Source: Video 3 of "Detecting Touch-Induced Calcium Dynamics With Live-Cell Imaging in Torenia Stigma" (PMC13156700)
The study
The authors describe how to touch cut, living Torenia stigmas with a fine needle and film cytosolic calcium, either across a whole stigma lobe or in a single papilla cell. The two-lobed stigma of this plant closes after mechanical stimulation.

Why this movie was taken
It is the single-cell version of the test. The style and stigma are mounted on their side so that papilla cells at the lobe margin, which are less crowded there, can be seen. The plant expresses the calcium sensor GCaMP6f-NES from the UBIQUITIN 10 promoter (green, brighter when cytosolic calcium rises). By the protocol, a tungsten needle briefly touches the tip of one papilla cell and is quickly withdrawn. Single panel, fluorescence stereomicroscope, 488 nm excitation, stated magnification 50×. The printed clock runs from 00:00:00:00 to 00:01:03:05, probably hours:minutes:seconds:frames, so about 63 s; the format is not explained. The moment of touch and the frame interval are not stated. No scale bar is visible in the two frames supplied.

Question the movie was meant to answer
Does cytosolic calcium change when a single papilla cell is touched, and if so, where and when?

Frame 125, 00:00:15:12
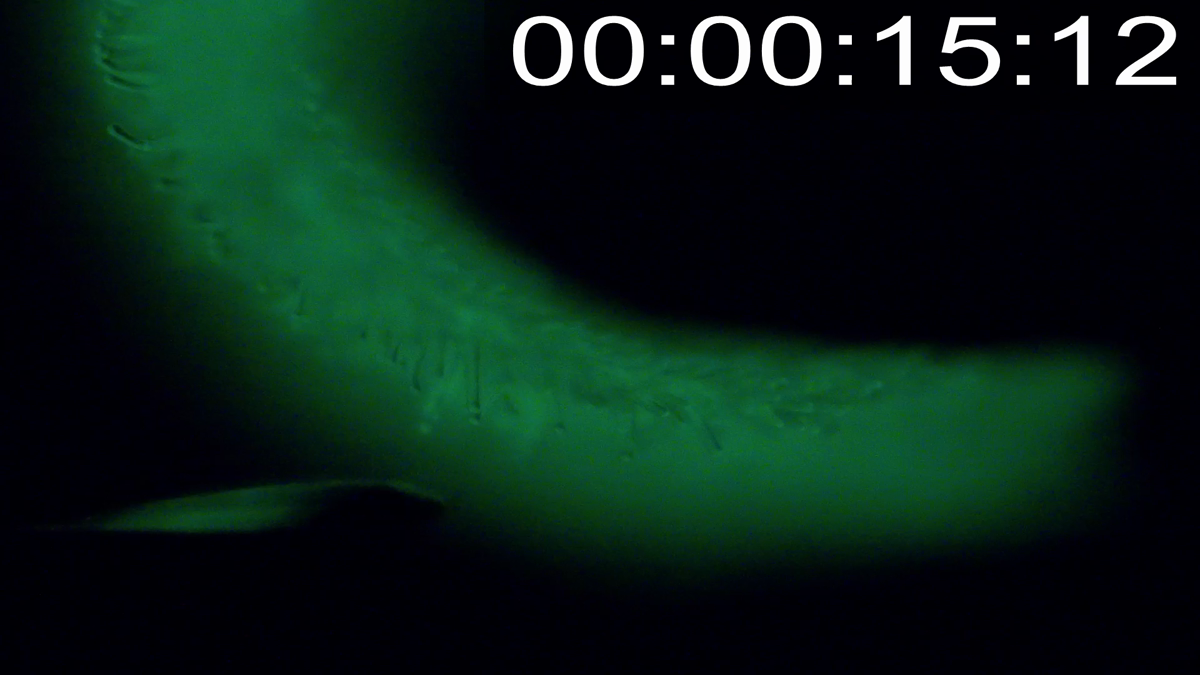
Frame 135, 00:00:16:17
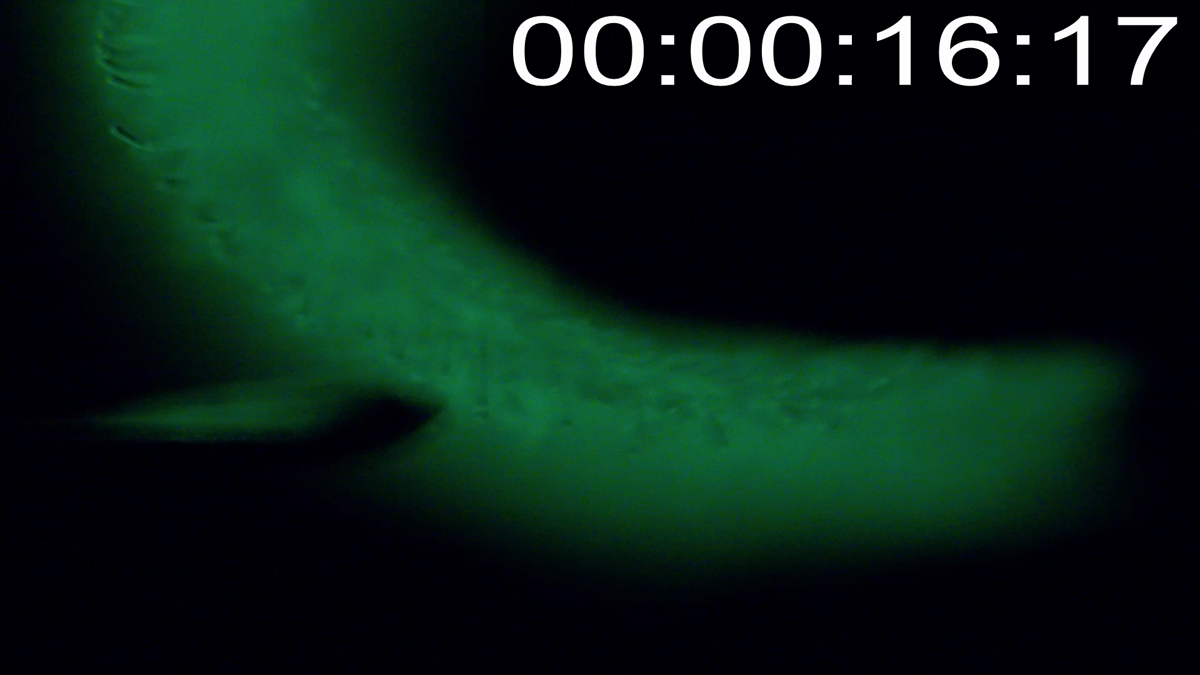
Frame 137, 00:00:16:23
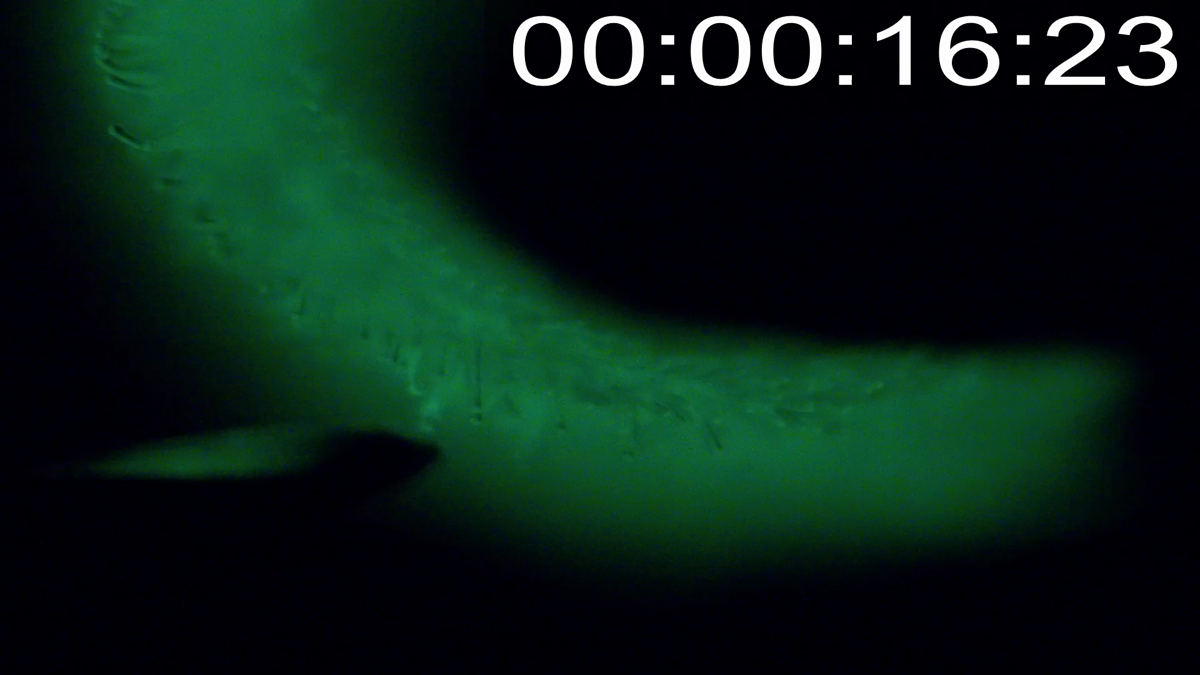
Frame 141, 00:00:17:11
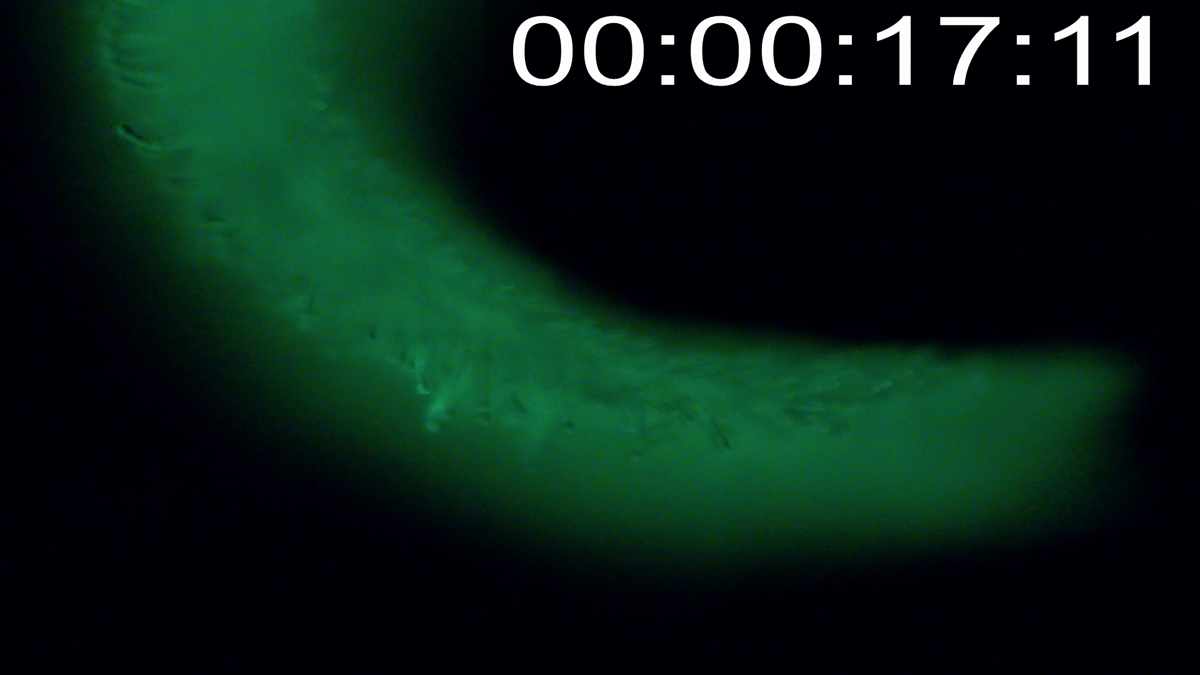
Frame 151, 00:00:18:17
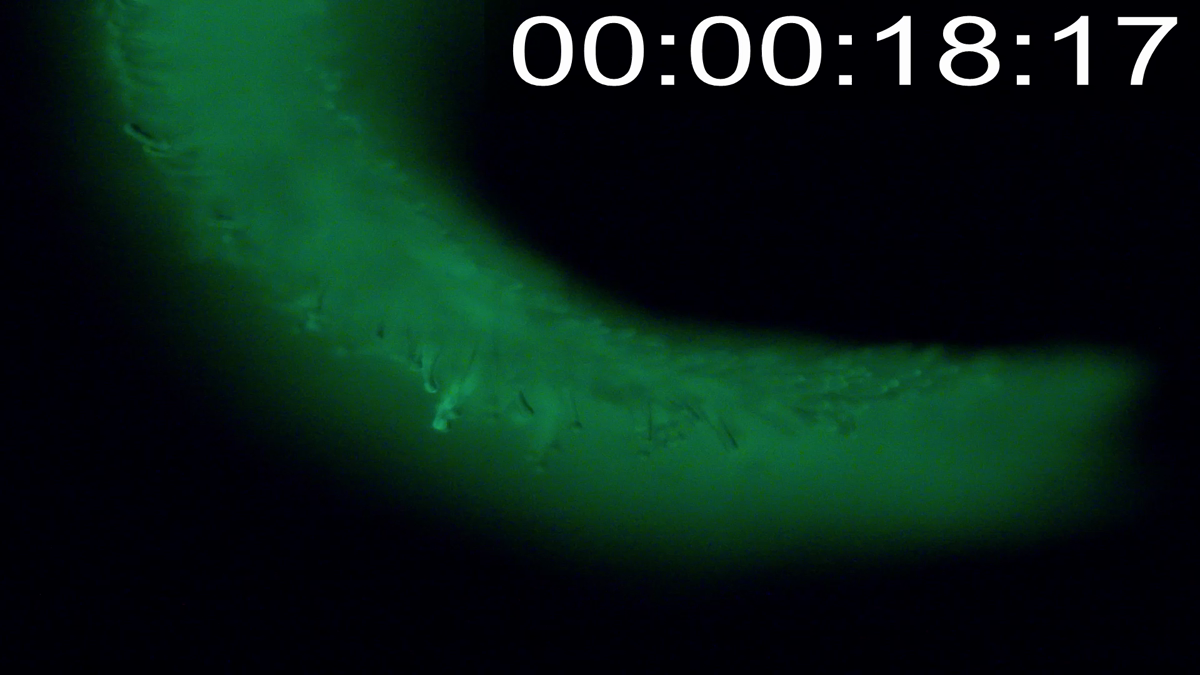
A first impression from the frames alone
A spot about half a lobe width away raises calcium almost together with the touched papillae. Seen and measured in the notes: after the push at frames 134-135, the two touched papillae are up by about 10-20% at frames 136-137. The far spot is up by about 6-10% in the same frames, while neighbouring lobe tissue changes by 2% or less. The spot then grows while the tissue between stays much weaker. Established knowledge: calcium waves relayed from cell to cell are usually much slower than electrical or strain signals, and the later spread in this same movie takes seconds over similar distances. Inference: the far site was recruited by a separate fast route. This could be strain focused at the inner bend by the push, a fast electrical signal, or a long cell or cell file under the touched papillae that reaches the far side. If real, the first lobe response is not simply outflow from the papillae. The needle hid the exact onset, so the lag could be up to a few frames.

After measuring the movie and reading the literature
Touching stigma hairs quickly lights a distant spot
In the one touch filmed, when a needle pushed hair cells at the edge of a Torenia stigma, a small patch of tissue about 0.15-0.2 mm away raised its calcium within about a quarter of a second, along with the touched hairs; how the stimulus got there is not known.

One touch in one stigma is all this movie offers, and the tests that would tell a travelling signal from strain (voltage, faster imaging, anatomy, a papilla flick against a lobe push) cannot be run on it.

What is seen is solid. In frames 134-136 the needle presses marginal papillae and moves the lobe by 5-6 px at first. After registration, a small patch near the opposite, concave edge goes from 0.5% at frame 134 to 2.9, 6.7 and 10.7% in the next three frames, while five surrounding patches average 0.6-1.4%. Of 245 tiles, the 14 strongest all lie on or between touched papillae and patch, or just left of them. Papilla A is half-way up at frame 136.0 and the patch at 135.6, so any lag is below about one frame, 0.125 s. An earlier approach serves as a control: with the needle over the same papillae in frames 111-123 and the lobe hardly moved, the patch only dimmed with everything else. The first reader's observation therefore holds.

His inference holds in part. The patch does come up before the rest of the lobe, and at 150-220 um within two frames would imply at least about 0.6 mm/s. A weak line joins it to the contact and rises no later than the patch, which favours a narrow path. Against that, the line lies near the needle, leads by only about half a frame, and appears exactly while the lobe is displaced. Strain at the bend is just as likely.

The patch then holds near 10% for about 0.75 s and rises again. I first read this as the patch launching the slow wave. A map of the second rise does not carry that: the region around the patch is the first lobe tissue to rise, but papilla B is still rising, the apparent speed depends on the threshold, and the lobe is sliding at the time. I have withdrawn that claim and its speed.

Video 2 bends the whole lobe, which lights within a few frames; it cannot test the point.

The source paper's Fig. 3B shows the patch clearly from 4.08 s and faintly at 1.58 s, under a caption about a single papillar cell; text, other figures and the video still say nothing of the early start. The parent paper was unavailable. Touched hairs that send fast calcium into the organ are known in Venus flytrap, and touch signals of millimetres per second in Mimosa. What is left as new is the early remote patch in Torenia, seen once, cause unknown.

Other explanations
1. DIRECT STRAIN at the inner bend.
For: the lobe moves 5-6 px in frames 134-135 and spot and papilla rise together; the earlier 1 px displacement gave nothing.
Against: only one small patch of the same bend responds; the line.
About 42%, level with narrow-path conduction.

2. DEEP CELLS PRESSED under the needle that reach the far side. A variant of either.
For: the needle tip lies at the lower end of the line. No anatomy to test it.

3. ORDINARY CELL-TO-CELL WAVE, only under-sampled.
For: a line of raised calcium connects contact and spot, and at a 2% threshold the later spread reaches 40 px by the same frame as the spot and 80 px about 3.5 frames later, much faster than the 18 frames at 8%.
Against: the first step is complete by 137 with tissue 40-60 px beside it still at 1-3%.
About 9%.

4. FOCUS, MOTION, SHADING.
Against: flat ring and control strips; earlier needle cover gave a dip, not a rise.
About 4%.

5. LIGHT scattered from the papillae.
Against: dimmer tissue between; papilla B rises while the spot is flat.
About 3%.

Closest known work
Nearest opened: PMC8857258 (Venus flytrap, passages read). Touching a trigger hair raises calcium at its base, then over the trap with an action potential; 2.66 mm/s within the hair. Same: fast signal from a touched hair to the organ. Different: no voltage here, and here a discrete patch away from the touched hairs.

PMC9663552 (Mimosa, passages read): 1.31 mm/s in a leaflet vein after wounding; touch calcium 5.87 and action potential 5.52 mm/s on the rachilla; bimodal wound signals. Different scale, along veins.

PMC8904797 (Arabidopsis trichome, passages read): rapid rise at the base, then a concentric wave at 1.0 um/s. No remote early site.

PMC10511701 (Arabidopsis leaf, passages read): touching trichomes near the main vein also raises calcium in that vein, over tens of seconds. Closest for a second tissue being recruited.

PMC13156700 (source, opened): shows the late patch in Fig. 3B.

PMC12238511 (parent paper): tried, unavailable; it may already report this.

PMC9586480, PMC12054841: not opened.

LEFT AS NEW: the timing of a remote patch in a touched Torenia stigma, from one event.

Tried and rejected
WITHDRAWN from my first version: that the spot launches the slow wave, and that this wave runs at about 50 um/s. A map of the second rise came out only partly for it. The inner region around the spot is the first lobe tissue to rise (spot 144-146; line 145-154; upper papilla A 146-156, by threshold), but papilla B was still rising at 141, tissue 40 px away can start as early as the spot, and the speed depends on the threshold. The second rise also begins (143) while the lobe is sliding (139-147), so a second mechanical stimulus is possible.

Focus, drift and shading: rejected.

Scattered light: rejected.

Line leading the spot: suggestive only.

Papilla B onset: hidden by the needle, not used.

Frames 251-253: small drop together with a registration jump, not used.

